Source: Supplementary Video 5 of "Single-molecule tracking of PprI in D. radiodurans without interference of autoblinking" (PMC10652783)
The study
The authors image single molecules of PprI, a DNA repair and transcription regulator, in live D. radiodurans. Unlabelled cells of this species also give spontaneous fluorescent spots ("autoblinking"), which can be confused with the tag. Wild-type and tagged strains are filmed in three media: rich TGY, PBS and minimal medium.

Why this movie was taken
It is the tagged strain in PBS. PprI carries the photoconvertible protein mMaple3 at its C-terminus, at the genomic locus. Cells were grown in TGY, washed six times in PBS and imaged in PBS medium. After pre-bleaching with strong 561 nm light, weak 405 nm light activates a few mMaple3 molecules at a time and low-power 561 nm light excites them. Single greyscale fluorescence channel, near-TIRF (HILO) illumination; bright spots may be mMaple3 or autoblinking. 300 frames, 0.01746 s per frame, about 5.2 s. Scale bar 5 µm.

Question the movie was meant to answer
In PBS, how do the fluorescent spots in tagged cells look against the background, in brightness, duration and movement?

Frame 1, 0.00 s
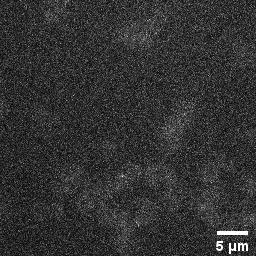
PprI in Deinococcus radiodurans is a metalloprotease that, from other work, cleaves the repressor DdrO after DNA damage and so releases the DNA repair genes. Here every PprI is made from its own locus with mMaple3 at its C-terminus, in round cells that usually stay together as pairs and tetrads. Weak 405 nm light converts a few mMaple3 molecules to the form excited at 561 nm; each should shine until it enters a dark state or bleaches. A free cytosolic PprI should spread its photons over much of a cell within one 17 ms exposure, whereas one held on DNA or another large partner should give a compact, steady spot. Autoblinking can imitate the latter, so brightness, duration and movement must be weighed together.

At this moment nearly all the tag is dark. The cells show only as faint hazy patches several micrometres across, probably tetrads or small clusters, lit by residual autofluorescence and perhaps blurred, fast-moving PprI. One compact spot stands clearly above the haze in a lower central patch, with a weaker, slightly elongated one in a patch below it. Both could be PprI-mMaple3 or autoblinking; a single exposure cannot separate them, nor show whether either moves. No DNA damage was applied beyond the imaging light, as far as the background says.

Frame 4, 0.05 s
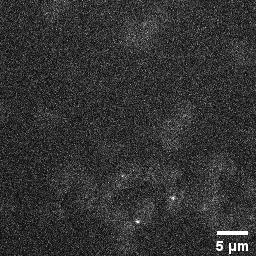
Single emitters in three cell patches stay nearly in place while their light output flickers. In the lower central patch, the original emitter holds its position to within roughly 0.2 µm over four exposures, dimming at 0.03 s and recovering. The one below it fades almost into the haze at 0.03 s, then flares brightest at 0.05 s at the same site, more like one fluorophore blinking than a molecule travelling through. A third emitter switches on at 0.02 s in a neighbouring patch, first smeared, then more compact, shifting by at most about 0.3 µm.

A freely diffusing protein of about 60 kDa, the likely size of the PprI fusion, could cover more than half a micrometre between exposures. These emitters are therefore confined, perhaps PprI held on the nucleoid or in a larger complex, but stationary autoblinking fits equally well. The third, smeared at first, is the better candidate for a mobile protein, though weakly so. Fast-moving PprI could still be lost in the haze.

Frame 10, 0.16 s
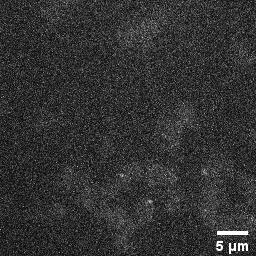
The emitters now separate into one that stays put and others that are brief or possibly moving. The faintest of the three at 0.05 s stays at one site through every exposure to 0.16 s, brightening at 0.07 and 0.14 s and dimming between. This suits a single fluorophore flickering on an immobile partner. That partner need not be the nucleoid: in vitro, a related PprI bound single-stranded but not double-stranded DNA [PMC10904395]. Fixed autoblinking fits too.

The two brighter emitters fade by 0.09 s, through a dark state, bleaching or loss of focus. A compact, slightly elongated spot then appears at 0.10 s about 1.1 µm from one vanished site, within the same cell, shifts about 0.7 µm by 0.12 s, and is gone at 0.14 s. If this is one molecule, it moves like a PprI only loosely or transiently held; two separate emitters switching on in turn remain possible.

Another emitter, lit at 0.14 s in a neighbouring cluster, shifts about 0.5 µm and blurs, and a further one lights at 0.16 s. The cells' haze barely changes, so no large pool of PprI is being converted.

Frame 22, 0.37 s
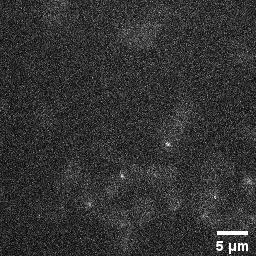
One emitter remains anchored while a cell nearby gives the best hint so far of mobile PprI. The anchored emitter is seen at the same site in every exposure to 0.37 s, strong at 0.19 s, fainter at 0.30 s, then brighter again. Confinement this long argues against free diffusion and fits PprI-mMaple3 held on a large partner, or immobile autoblinking.

In the cell that gave the shifting spot at 0.10–0.12 s, a stretched spot appears at 0.21 s, and a more blurred one lies about 1.3 µm away at 0.23 s, still within that cell. Stretching and blurring are what a protein moving during the exposure should show, and the step is large but possible for free PprI. A second emitter switching on is the alternative.

The two other emitters lit at 0.16 s have left their sites by 0.19 s. Of later ones, one at a cell's edge holds to about 0.2 µm from about 0.3 to 0.37 s, and a broader one in a cluster beside it lasts as long, perhaps slightly out of focus. Another is seen only at 0.33 s. A bright spot at the end of an elongated cluster is new at 0.37 s. Sparse mMaple3 activation would produce this scattered turnover, but so would autoblinking.

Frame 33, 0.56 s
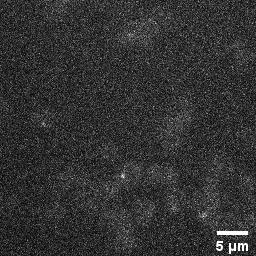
Several emitters are now held in place, and their light fluctuates more than their position does. The long-lived one dims at 0.44 s to a little over half its usual output without going fully dark, recovers one exposure later, is strong at 0.49 s and is still there at 0.56 s. One anchored fluorophore that spends part of an exposure in a dark state would dim this way. mMaple3 could do so, and autoblinking could do the same.

Two more emitters in neighbouring clusters behave similarly. One stays within about 0.2 µm from 0.37 to 0.56 s, briefly looking elongated at 0.44 s; the other is clear from 0.40 to 0.49 s, then weakens into the haze. If these are PprI, they are probably bound to a large or immobile partner, for at least as long as the dye lasts.

The bright emitter at the elongated cluster's end is gone by 0.40 s, and another elsewhere is clear only at 0.44 and 0.45 s. No convincing travel links these brief flashes, so bleaching, blinking and escape by diffusion all remain possible.

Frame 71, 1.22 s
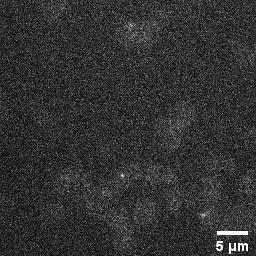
Two anchored emitters now outlast all the others. Both sites lit at 0.56 s persist to 1.22 s, apart from single dim exposures, holding position to roughly 0.1 µm while their output varies. Neither drifts measurably over this time, so their partners are immobile too. Such confinement rules out free diffusion, but does not prove that PprI is bound. Averaged over time, the haze resolves rounded, paired cells about 3 µm wide with brighter rims and septa. One emitter lies over the body of its cell, almost 1 µm inside the outline; the other sits at a cell's very edge. Autoblinking in other work marks this species' outer walls and septa [PMC6145920], so the edge emitter could more readily be an envelope autoblinker, though PprI near the envelope would look the same.

Elsewhere, scattered cells briefly light single emitters, three of them at 0.66 s. One in the elongated cluster is visible from 0.96 to 1.03 s, wandering about 0.5 µm, so it was probably held; others last one to three exposures. A new emitter in the uppermost cluster lights at 1.19 s and is still there at 1.22 s. These suit sparsely activated PprI-mMaple3, though short autoblinks remain possible.

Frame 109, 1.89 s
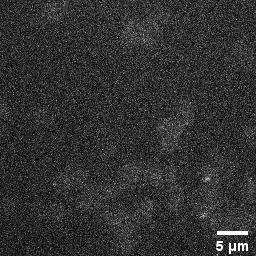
One of the two long-lived anchored emitters now goes dark. The one in the lower central cells, lit since the start, weakens at 1.33 s and is lost at 1.34 s, after about 1.3 s of confinement. Light then appears about 0.9 µm away in the same cell pair at 1.36–1.40 s and again at 1.48–1.52 s. That is too far for an emitter that had kept within 0.1 µm, so it is probably another fluorophore; a released and recaptured PprI is possible.

A new emitter holds in the uppermost cluster. Lit at 1.19 s and nearly dark from 1.24 to 1.29 s, it reappears about 0.8 µm away at 1.33 s, returns to its first site at 1.36 s, then stays within about 0.3 µm, brightest near 1.47 s, and is lost by 1.71 s. Its jitter exceeds that of the older two, as a loosely tethered PprI might show. The second old emitter, at a cell's edge, persists at modest, fluctuating brightness, confined for about 1.6 s.

Other cells keep lighting sparsely. The elongated cluster gives bright flashes at 1.38 and 1.73 s and two spots about 2.4 µm apart at 1.45 s, so separate molecules. An emitter new at 1.78 s persists to 1.89 s, shifted by only about 0.25 µm, so it is probably held.

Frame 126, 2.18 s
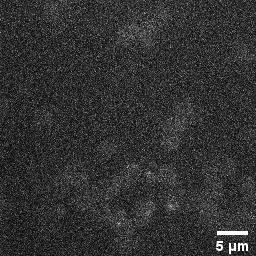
The last of the first long-lived emitters now goes dark, together with its newer neighbour, while fresh emitters light in other cells. The long-lived one, at a cell's edge, keeps within about 0.25 µm, a confinement of about 1.8 s. The neighbour, about 6 µm away and so a separate molecule, is dim at 1.99 s, flares at 2.03 s, and by 2.08 s has crept about 0.5 µm from where it lit at 1.78 s. The older one did not move, so this creep belongs to the neighbour or its partner, as for a PprI tethered to something mobile. Both weaken at 2.10 s and are lost at 2.11 s. The cells' haze is unchanged and a new spot lights elsewhere at 2.11 s, so loss of focus is unlikely; the shared timing is probably chance, and each bleached or entered a dark state.

A bright emitter flashes in the upper-left cluster at 1.90–1.92 s. The elongated cluster lights one faint emitter at 2.08 s and another at 2.13 s, almost 4 µm apart, probably separate molecules. In the central lower cells, an emitter appears at 2.11 s and stays within about 0.3 µm to 2.18 s as it weakens, when two more light in separate patches. Single-step-like loss fits mMaple3 but does not exclude autoblinking.

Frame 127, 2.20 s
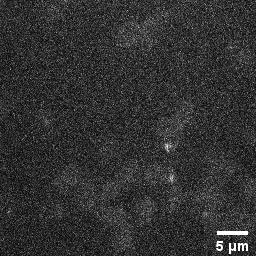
The active emitters are almost completely replaced within a single 17 ms exposure. The three spots lit at 2.18 s, none of them bright, all sink into their cells' haze, while two brighter emitters switch on, one at the lower end of the elongated cluster and the other in the patch below it. They lie about 5 µm apart, and each is more than 3 µm from any spot just lost, across cell boundaries. In cells about 3 µm wide, no PprI could make such a jump, so these are new molecules rather than the old ones moved.

Such abrupt on and off switching suits single mMaple3 molecules being converted and then going dark, though autoblinking can switch as sharply. The upper emitter has a compact core with a short tail, and the lower one is stretched to more than 1 µm along one axis. That stretch may be PprI moving during the exposure, but defocus or photon noise could also produce it. Whether either is held depends on the next exposures.

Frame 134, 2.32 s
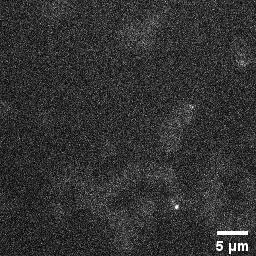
One emitter that lit at 2.20 s proves briefly held, while the other darkens almost at once. The upper emitter, at the end of the elongated cluster, is weaker and within about 0.3 µm at 2.22 s, then lost by 2.23 s. The lower stays within about 0.3 µm for three exposures as it fades, and a faint, blurred spot lies about 0.8 µm away at 2.27 s. This could be PprI released from a partner and starting to move, but a second emitter fits equally well. The stretched shape at 2.20 s is therefore weak evidence for motion.

The upper cluster flashes once, at 2.29 s. At 2.32 s one emitter in a lower patch becomes far brighter and more compact than its contemporaries, so it is probably nearly immobile and in focus. A faint signal about 1 µm away was already there at 2.30 s and remains, suggesting a new fluorophore rather than a traveller. Such brightness could be autoblinking or a mMaple3 burst; its duration will help.

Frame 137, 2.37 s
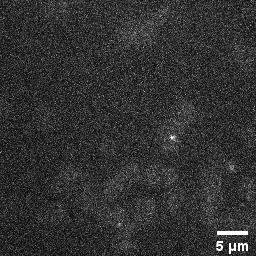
The exceptionally bright emitter at 2.32 s releases its light as a brief burst. It is only a faint remnant at 2.34 s, within about 0.3 µm, and is lost by 2.36 s. It was therefore nearly immobile while visible, but its brightness did not bring persistence. A burst ending in bleaching or a dark state fits both mMaple3 and autoblinking, so its identity stays open.

At 2.36 s almost every cell is dark, then several light at 2.37 s. The strongest emitter, near the lower end of the elongated cluster, lies almost 6 µm from the one fading at the opposite end, so it is a different molecule. Faint light beside its compact core could be motion during the exposure, a second emitter or noise. The broader spot in a cluster to its right may be moving or out of focus.

A weak emitter in the lowest cluster, visible at 2.34 s, returns within about 0.2 µm after one dark exposure, probably a held fluorophore blinking.

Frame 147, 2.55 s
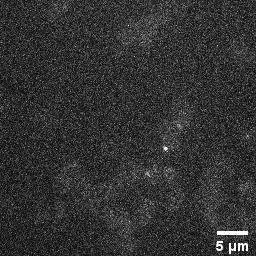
Single emitters keep taking turns within the same clusters, and one cell gives the clearest hint of mobile emitters. The emitter in the elongated cluster is replaced by another compact spot about 1.9 µm away at 2.41 s, and both are dark by 2.43 s. One free protein would rarely step that far in 35 ms, and it should blur, so two separate molecules are more likely.

In a lower patch, one whole cell brightens, to about one and a half times its usual haze at 2.44 s and twice at 2.46 s, with a small bright core. This glow far exceeds the cell's normal fluctuation. At 2.48 s it collapses, and a compact spot about 1.9 µm from the core takes its place, holds to 2.50 s and is gone by 2.51 s. Fast PprI-mMaple3 sweeping through the cytosol and then caught would give this order. However, the glow carries several times the light of the later spot, so more than one fluorophore, or a bright emitter far out of focus, may contribute.

At 2.55 s a very bright, compact emitter lights at the elongated cluster's lower end, so it is nearly immobile for that exposure. Weaker ones, over 4 µm away, are separate molecules. Autoblinking remains possible throughout.

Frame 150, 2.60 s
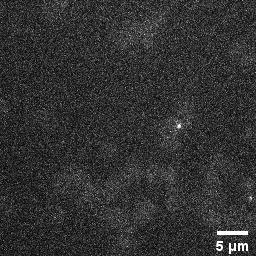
Two PprI-mMaple3 candidates in the elongated cluster are held in place, but their light ends and builds independently. The bright emitter at its lower end stays within about 0.2 µm at 2.57 s, weaker, and is lost at 2.58 s, so it was immobile for its roughly two visible exposures and then bleached or went dark. The second, about 4 µm away and faint at 2.55 s, brightens over the next two exposures and keeps its position to about 0.1 µm through 2.60 s. Both shine together at 2.57 s, which rules out one molecule hopping between the sites.

Brightening in place suggests a fluorophore that spent only part of the first exposure switched on, or slow settling into focus; binding from the cytosol is possible but unproven. In a cluster near the field's edge, another emitter lights at 2.58 s and sharpens within about 0.2 µm. Held PprI and fixed autoblinking both fit.

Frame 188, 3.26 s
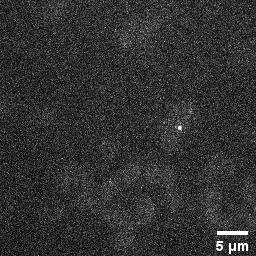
A single site in the elongated cluster stays lit almost without a break to 3.26 s, while most others light only briefly. It is strong to about 2.67 s, dims to roughly half by 2.83 s, and creeps about 0.3 µm by 3.04 s. It goes dark for a single exposure at 3.16 s, then is back at the shifted site at 3.18 s, abruptly brighter than before and steadier. Returning in place suggests one anchored fluorophore blinking. The jump in output and loss of flicker would be better explained by a second fluorophore close by taking over. The creep could be slow movement of a tethered PprI. Its long life keeps autoblinking open, since a few immobile autoblinkers in other work lasted over 1 s, though most left within tens of milliseconds [PMC6145920].

The emitter near the field's edge is dark by 2.71 s. One in the upper-left cluster lights at 2.86 s, is brightest by 2.90 s, and keeps its place until 3.11 s, so it was held for a quarter of a second. Bright emitters flash at 2.97–2.99 s in a lower cell and at 3.13 s near the field's edge. In the central lower cells one weak site relights several times from 2.78 to 3.16 s. No emitter shows clear free diffusion.

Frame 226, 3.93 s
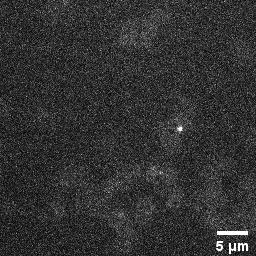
One emitter in the elongated cluster now dominates, held and strongly lit in every exposure while almost every other cell stays dark. It creeps rather than staying fixed: about 0.25 µm away by 3.37 s, back by 3.70 s, then slightly beyond its starting point. Its mean squared displacement grows steadily, equivalent to roughly 0.07 µm²/s, about a hundredfold slower than a free protein should move, and the cells themselves do not drift. Free PprI would have roamed its whole cell in that time. PprI-mMaple3 bound to a mobile partner could creep like this; so could an autoblinker, some of which diffuse around the cell periphery in other work [PMC6145920]. Its brightest pixels reach the display's limit, so its breadth at 3.70 s cannot be read as extra molecules. The steady output contrasts with the flicker of the earlier held emitters.

In the central lower cells, the haze rises slightly and weak peaks recur at two sites about 0.9 µm apart, one from 3.58 s and the other from 3.74 s. Return to the same places favours two dim, fixed emitters rather than mobile PprI blurred within one cell.

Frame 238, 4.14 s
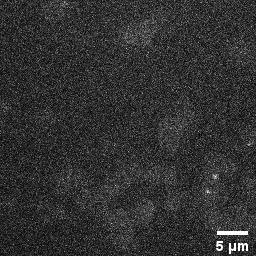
The emitter that dominated the elongated cluster goes dark abruptly. It holds within about 0.2 µm up to 4.07 s, shifts about 0.5 µm by 4.10 s while still bright, and is absent at 4.12 s with its cell's haze intact. Such one-step loss suggests a single fluorophore bleaching or entering a dark state, after more than 0.9 s of strong, unbroken output. The late shift is faster than its earlier creep. It could be a tethered PprI coming loose just before its tag went dark, or a neighbouring fluorophore taking over; autoblinking still fits.

In the central lower cells, one weak peak recurs within about 0.2 µm from 3.93 to 4.12 s, with a second about 0.9 µm away at 4.03 s, again favouring dim, fixed emitters.

In a cluster on the right, a weak emitter steps in one general direction, about 0.5 µm from 4.07 to 4.10 s and about 0.5 µm more by 4.14 s, perhaps slow-moving PprI, though noise contributes. A second, 2.7 µm away at 4.14 s, is a separate molecule.

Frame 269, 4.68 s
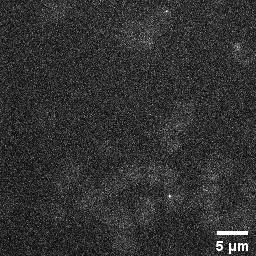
One emitter in the lower cells is now held in place, and its output varies far more than its position. It lights at 4.28 s near its cell's edge, is faint at 4.31 s, bright at 4.42–4.43 s, weak again at 4.47 s and 4.59 s, and compact and bright at 4.68 s, within about 0.1–0.2 µm. Free PprI would not stay so confined for 0.4 s. PprI-mMaple3 bound to a large or immobile partner fits, but so does fixed autoblinking. It looks broad at 4.50 s because company arrives: a second spot lies about 0.6 µm away at 4.49 s, and another about 1.6 µm away at 4.52–4.54 s while the anchored one still shines. These could be two emitters, or one PprI moving past within the cell.

Two other clusters light probably held emitters: one at the upper cluster's edge stays within about 0.4 µm from about 4.5 to 4.68 s, and one to its right within about 0.5 µm from 4.57 s, broader as it weakens.

Of the right-hand pair seen at 4.14 s, the moving one is lost at once, while the other holds to about 0.1 µm for five exposures, to 4.21 s. Separate bright spots flash in three lower cell groups at 4.24 s. The elongated cluster's dominant emitter does not return at comparable brightness, which favours bleaching or a long dark state.

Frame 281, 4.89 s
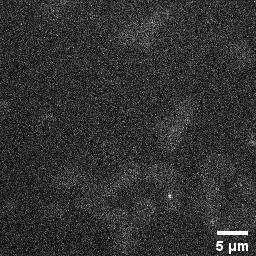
One emitter in the lower cells stays anchored while it blinks. It weakens at 4.71 and 4.75 s, recovers at 4.78 s, almost vanishes at 4.82 s, then returns compact and bright at 4.85 and 4.89 s, always within about 0.1 µm. It has now been confined for nearly 0.6 s. Recovery on the same spot favours one fluorophore passing through short dark states over successive molecules arriving from the cytosol. PprI-mMaple3 held on the nucleoid or a large complex would behave this way, but its brightness and repeated returns keep immobile autoblinking equally plausible.

The emitter at the upper cluster's edge also flickers, wandering within about 0.5 µm until 4.85 s before sinking into the haze, perhaps tethered loosely. Its right-hand neighbour is missing at 4.75 s, returns in place at 4.78 s and is then lost, as a held fluorophore blinking before bleaching or a longer dark state would do. Weak new light at the field's edge at 4.89 s is too brief to interpret.

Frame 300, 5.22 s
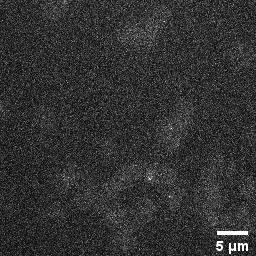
The anchored emitter in the lower cells stays held to the end of the movie, so its confinement now lasts about 0.9 s. It keeps within about 0.1 µm with no measurable drift, moderately bright to 5.17 s and reduced to a faint point from 5.19 to 5.22 s. This again suggests a fluorophore fluctuating on an immobile partner, either held PprI-mMaple3 or fixed autoblinking.

Other cells still light sparsely. A weak emitter in the upper cluster keeps its place from 4.99 to 5.06 s and is then lost. At 5.22 s a bright emitter with a short tail switches on about 4.4 µm from the anchored one, so it is a separate molecule; its tail could be motion, a neighbour or noise.

Over the whole movie, this strain in PBS shows many brief emitters and a few long-lived, confined ones against faint haze, with only tentative signs of free diffusion, at 0.21–0.23 and 2.44–2.48 s. The untagged strain filmed in PBS also blinks, but about four to six times less often for its cell area, and only one of its emitters is held for longer than about 0.1 s. Most emitters here are therefore probably PprI-mMaple3, although no single spot can be assigned.

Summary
PprI is a metalloprotease that, from other work, cleaves the repressor DdrO after DNA damage and so releases the repair genes. Here each PprI carries mMaple3, and weak 405 nm light should switch on a few at a time. The clustered cells keep a faint, nearly unchanged haze from 0.00 to 5.22 s, while sparse emitters turn over within it, about two-thirds of them seen for a single exposure. A minority are held: one in the lower central cells from 0.00 to 1.33 s; one at a cell's edge from about 0.3 to 2.10 s; one in the uppermost cluster from 1.19 to 1.69 s; one in the elongated cluster from 2.53 to 4.10 s, dominant from 3.18 s; and one in the lower cells from 4.28 to 5.22 s. Most of these flicker far more than they move. They could be PprI on a large or immobile partner, or autoblinking. The nucleoid is not an assured partner, since a related PprI bound single-stranded but not double-stranded DNA in vitro [PMC10904395].

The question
Largely. In PBS, single emitters stand out clearly against the weak haze of tagged cells. Brightness ranges from barely above the haze to beyond the display's limit (3.18–4.10 s). Most last one to four exposures, roughly 20–70 ms, but a few sites stay active for about 0.5–1.8 s. Persistent ones stay within about 0.1–0.5 µm; possible free movement at 0.21–0.23 and 2.44–2.48 s was too brief to follow. The untagged strain in PBS lights about four to six times fewer emitters for its cell area, similar in peak brightness, and only one lasts beyond 0.1 s (about 0.3 s). Number and persistence, rather than brightness, therefore set the tagged cells apart, so most spots are probably PprI-mMaple3. Each condition is one field, and single spots cannot be assigned: autoblinkers in other work usually leave within about 55 ms, but a few stay over 1 s [PMC6145920]. Washing with PBS lowered autoblinking there; the single untagged clips here do not show it, partly because rich medium's haze hides weak spots.

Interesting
First, held emitters differ in mobility. Three are fixed to localisation error for about 1–1.8 s, whereas the dominant one creeps at roughly 0.07 µm²/s, then shifts about 0.5 µm just before vanishing. PprI on a mobile partner or a diffusing envelope autoblinker could creep so; confidence that it moves is high, in the cause low. Track it alongside DNA and membrane stains, with a DNA-bound mMaple3 control.

Second, in one cell the whole body brightens at 2.44–2.46 s, then a compact spot replaces the glow. This could be fast PprI becoming caught, but the glow is too bright for one such molecule. Use shorter, stroboscopic exposures and fixed tagged cells; confidence is low.

Third, long-lived emitters are nearly absent from the single untagged field, which hints that held PprI, not autoblinking, gives most of them. Confidence is moderate. Film many untagged fields and vary the 405 nm power: mMaple3 activation should follow it, whereas autoblinking did not in other work [PMC6145920].

